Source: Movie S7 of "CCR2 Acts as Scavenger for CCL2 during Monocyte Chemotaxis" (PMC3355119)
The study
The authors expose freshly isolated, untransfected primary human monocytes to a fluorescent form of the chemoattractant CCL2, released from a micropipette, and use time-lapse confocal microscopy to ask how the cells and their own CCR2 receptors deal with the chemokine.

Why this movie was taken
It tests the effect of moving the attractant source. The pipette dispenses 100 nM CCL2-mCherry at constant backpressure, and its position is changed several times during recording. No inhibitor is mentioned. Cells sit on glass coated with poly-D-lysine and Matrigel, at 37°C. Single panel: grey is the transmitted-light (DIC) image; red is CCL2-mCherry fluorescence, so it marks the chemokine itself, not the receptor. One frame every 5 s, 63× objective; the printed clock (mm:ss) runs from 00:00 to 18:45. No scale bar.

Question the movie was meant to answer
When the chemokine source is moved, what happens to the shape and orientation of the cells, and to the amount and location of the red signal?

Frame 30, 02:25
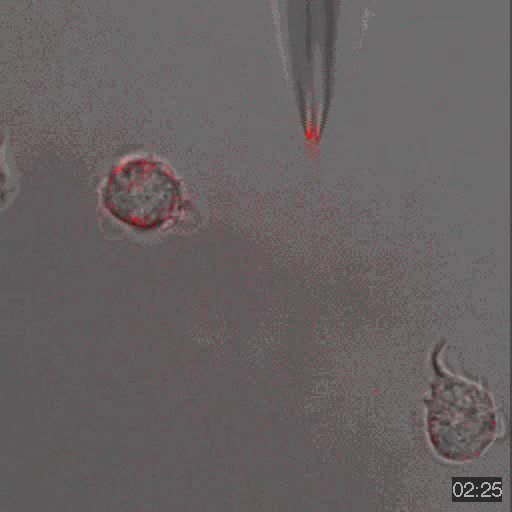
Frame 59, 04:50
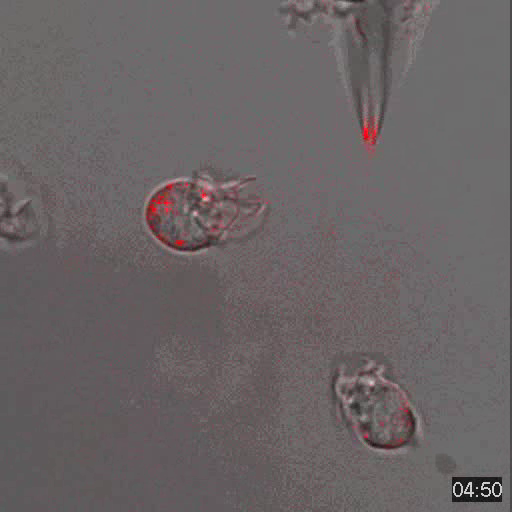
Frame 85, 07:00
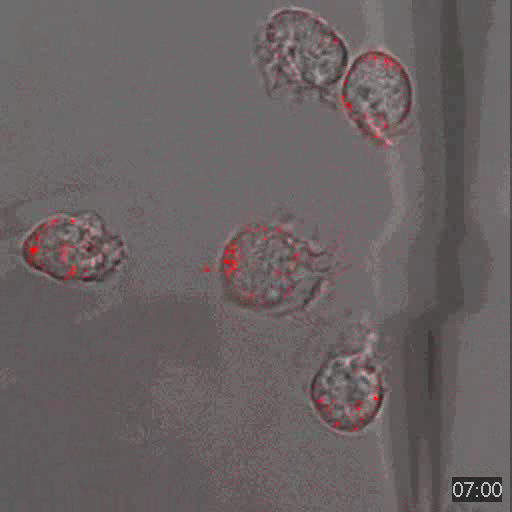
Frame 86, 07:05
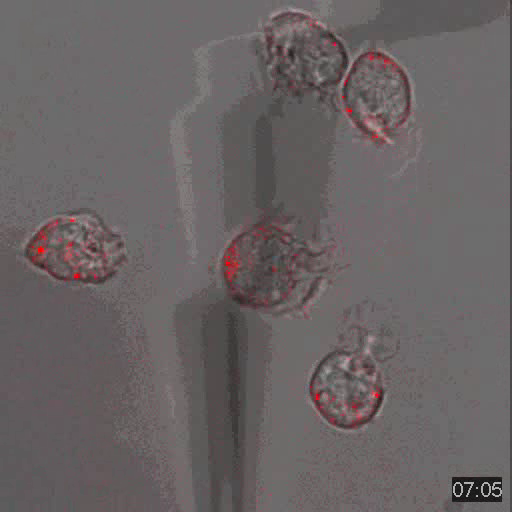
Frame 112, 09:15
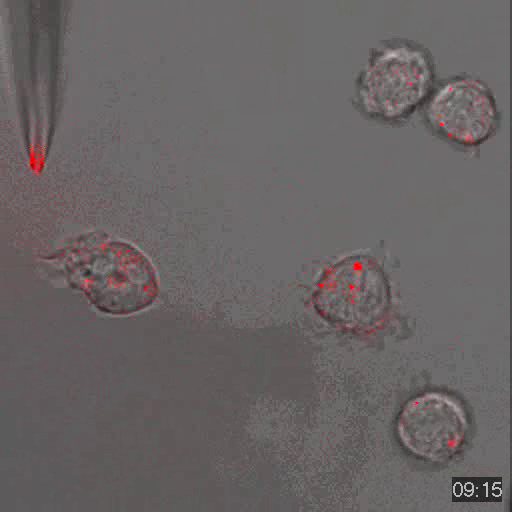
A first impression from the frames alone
The strong CCL2 rim appears at first exposure but is weak or partial when already-loaded cells meet the source again, yet they still orient. Seen: the nearer cell gains a marked surface rim from 00:30 to about 02:05. When the source returns near it (10:05-10:55) it mainly shows puncta, without an equally clear complete rim, yet builds a sourceward front. A round cell beside the pipette shows a nearly even rim from about 11:10, so the plume can still label a surface. Known: ligand-bound CCR2 can be internalised. Inference: loaded cells may steer with a depleted surface receptor pool. The lower cell of the pair does show partial rims around 12:15-13:20, so depletion would be incomplete or cell-specific.

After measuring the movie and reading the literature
Chemokine rim returns when the source returns
In four of four white blood cells followed through a second visit of a fluorescent attractant, the attractant's rim on the cell edge came back about as bright as the first time or brighter, so the suspected shortage of surface receptors is not seen.

What cannot be tested comes first: the movie has no receptor label, no measured dose and one focal plane, so depletion itself cannot be measured. What can be tested is whether the ligand rim is weaker when loaded cells meet the source again.

When CCL2-mCherry first reaches a naive monocyte it coats the edge, then appears in internal spots. In the nearer cell the rim grows from 17.5 units in the first 10 s to 32.5 after a minute, far above the empty-plume null of 2.5. When the pipette returns at about 10:00 that rim looks broken, with large spots. So far the reader is right.

The general claim is not borne out. The reader compared a mature first rim with, mostly, the first minute of the second contact. Matched by time and without bright spots, first and second rims are 17.5, 24.4, 28.4 and 20.4, 23.0, 28.3. The upper pair's lower cell goes from 30.0 at first seen contact to 14.1 with the source away and 32.1, almost fully closed, when the source is beside it; its ring forms within about 15-25 s. Its upper partner rises from about 10 to 18-22. The far cell rises from at most 20 to 21-25, though it is full of spots. Thus the second rim reaches the first in four of four cells, three clearly. The round cell by the pipette is dimmer than the two main re-exposed cells, not brighter.

Results against me: the nearer cell's coverage stays lower (0.79-0.85 against 0.86-0.92); the pair's lower cell is weaker on its third visit (24-27); its second ring coincides with rounding, and its gain in red is smaller in a tighter disc. Partial depletion with repeated exposure therefore remains possible.

In movie S3 spots return strongly after reinsertion, but rims are unresolved. With the CCR2 antagonist no rim is seen.

The source paper already reports perimeter binding, continued uptake through repeated reversals, and proposes recycling; it allows that surface receptors may fall while steering persists. Figures 2, 5, 6 and 8 show no rim measurement. Earlier work from the group reports even receptor distribution and rapid polarity flipping.

I conclude that the appearance is partly confirmed in one cell, that depletion on the second visit is not supported, and that the biology is that of the paper. Why the nearer cell's rim has gaps is untested.

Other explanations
Partial surface-receptor depletion, in A or after repeated exposure: for, A's lower coverage and P's weaker third rim. Against, second rims of 4 of 4 cells reach the first. Higher true dose could hide a loss. Probability 0.2.
General depletion on the second visit (the reader's inference): contradicted clearly by P and Q, and by A's matched rim. Probability 0.03.
Purely optical: rounding or focus makes vertical membrane a brighter ring. For, P rounds up over f143-148 and A contracts as rims rise. Against, P's clipped cell-associated red about doubles (8.9k to 18.7k), though with a fixed 18 px disc it rises less (about 8k to 11k) and one optical section cannot settle it. Probability 0.25 that it explains most of P's jump; overlaps with the best explanation.
Codec artefact: weak red erased in macroblocks. For, P's ring appears abruptly. Against, it persists f144-156, and Fig 6 at 11:40 also shows P biased to the rear/right. Probability 0.05 as sole cause.

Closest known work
PMC3355119 (source, opened) is nearest: same cells; perimeter binding, continued uptake on repeated reversal, recycling, possible partial surface drop. Left as new: only the per-visit rim numbers in four cells, which agree with it.
PMC2855346 (opened, passages): same group; receptors evenly distributed, monocytes/THP-1 flip polarity when the pipette moves. Differs: transfected tagged receptor, no ligand-rim comparison between exposures.
PMC6321256 (opened, passages): fluorescent CCL19/CCL21; notes CCR7 recycles while CCL19 is degraded. Differs: other receptor, no re-exposure in the passages read.
PMC9102224, PMC4452517: search results only, not opened.

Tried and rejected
Texture segmentation merged touching cells and pipette; replaced by hand-centred polar rims and fitted circles. Failed fits discarded or flagged: A f160, N f143 (f142-145 left out of the N means), F f78 and A f166/f178. S3 rim comparison abandoned: red too blocky. N rejected as naive control. P rechecked with a generous hand-centred search that keeps the highest median: 15-24 up to f144, 29-36 from f145, so a missed fit does not create the jump; its lower quartile stays low in most of those frames, so coverage there is unreliable. Literature searches found no per-exposure rim comparison.

